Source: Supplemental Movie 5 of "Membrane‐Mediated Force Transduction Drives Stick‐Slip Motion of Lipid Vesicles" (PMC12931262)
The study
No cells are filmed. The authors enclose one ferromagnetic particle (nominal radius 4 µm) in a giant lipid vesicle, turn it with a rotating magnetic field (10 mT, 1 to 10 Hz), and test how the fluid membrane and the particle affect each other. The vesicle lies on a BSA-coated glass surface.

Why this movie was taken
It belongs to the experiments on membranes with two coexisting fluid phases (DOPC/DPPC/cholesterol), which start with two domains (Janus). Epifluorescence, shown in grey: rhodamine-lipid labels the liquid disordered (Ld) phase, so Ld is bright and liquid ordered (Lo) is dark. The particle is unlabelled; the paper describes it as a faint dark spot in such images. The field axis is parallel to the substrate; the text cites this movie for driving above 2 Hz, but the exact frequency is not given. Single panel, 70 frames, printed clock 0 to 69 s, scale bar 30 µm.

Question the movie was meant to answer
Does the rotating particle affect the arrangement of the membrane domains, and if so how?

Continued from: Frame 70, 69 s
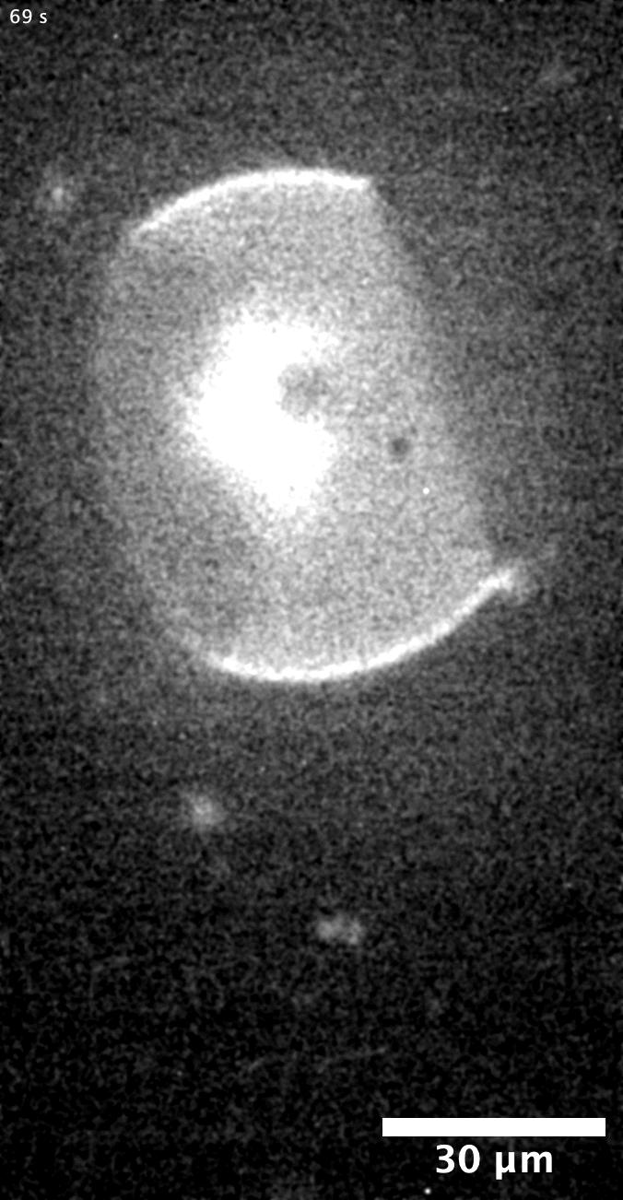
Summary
This synthetic membrane, about 68 µm across, separates into Ld (rhodamine-bright) and Lo (dim) fluid phases. Line tension favours short boundaries, whereas flow from a turning particle should drag and stretch domains.

From 0 to about 3 s the vesicle was quiet, with one Ld arc along its lower and right rim. By 6 s a thin Ld tongue crossed the upper rim, and from 9 s Ld met the rim at both poles. The Ld domain was then a band with a narrow waist that circulated about a side-to-side axis: the waist passed the lower pole at 18 to 22 s, the upper pole at 31 to 34 s, the lower again at 42 to 47 s and the upper at about 55 s. The apparent transfers between poles are this circulation. The waist widened from a few µm to about 25 µm. The two sides turned at different rates: about 25 s per turn on the right, by the domain edge and an attached lipid spot, and about 45 s on the left, by the large aggregate. Between 61 and 62 s everything stopped, leaving Ld arcs of about 35 and 50 µm joined by a hazy band, probably a belt between two Lo regions. The outline stayed round; the apparent cones were domain shapes.

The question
The movie answers this partly. The domain arrangement clearly changes, and only while the vesicle is moving: one Ld arc at rest becomes two opposed arcs by 9 s, and two remain when motion stops. Rigid tumbling of a simple Janus vesicle cannot do this, because one round cap meets the focal rim in a single arc, nor can it make the two sides turn at different rates. The membrane flowed and was sheared, and the Ld was drawn into a belt. Whether this split Lo in two is less certain, because an Lo patch or Ld strip on an out-of-focus face could have been present at the start.

The particle is the likely cause, given the abrupt start and stop, but its rotation is never seen and there is no undriven control beyond the quiet seconds at each end. One image per second cannot resolve driving above 2 Hz, but it does follow the slower membrane circulation.

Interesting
1. The Ld belt becomes more even turn by turn: opposed arcs of about 60 and 4 µm at 18 s, 60 and 20 µm at 44 s, and 40 and 25 µm at 56 s. It then persists for 7 s at rest. Shear between the faster and slower sides may wrap the domain around the axis, leaving an Lo cap on each flank that cannot meet across the belt. In another of the paper's movies (Supplemental Movie 3) a two-phase vesicle keeps one smooth boundary that ends roughly side-on, so a belt is not inevitable. Confidence is high for the belt, moderate for the shear and low to moderate for the split. Confocal stacks before, during and for minutes after driving would test this.

2. The two flanks turn at different rates (about 25 and 45 s). The particle may sit closer to the faster side and drag it harder. Confidence is high for the difference, low for the cause, since the particle is not located while driven. Brightfield tracking of the particle with membrane-bound tracers would test it.

3. The vesicle travels about 65 µm at about 1.1 µm/s. Debris ahead is pushed aside, and debris behind is drawn in at up to 2 µm/s. Internal rotation may make the vesicle roll along the glass and pump the fluid around it. Confidence is high for the travel, moderate that the vesicle makes the outside flow. Reversing the field and tracking debris farther away would separate this from chamber drift.

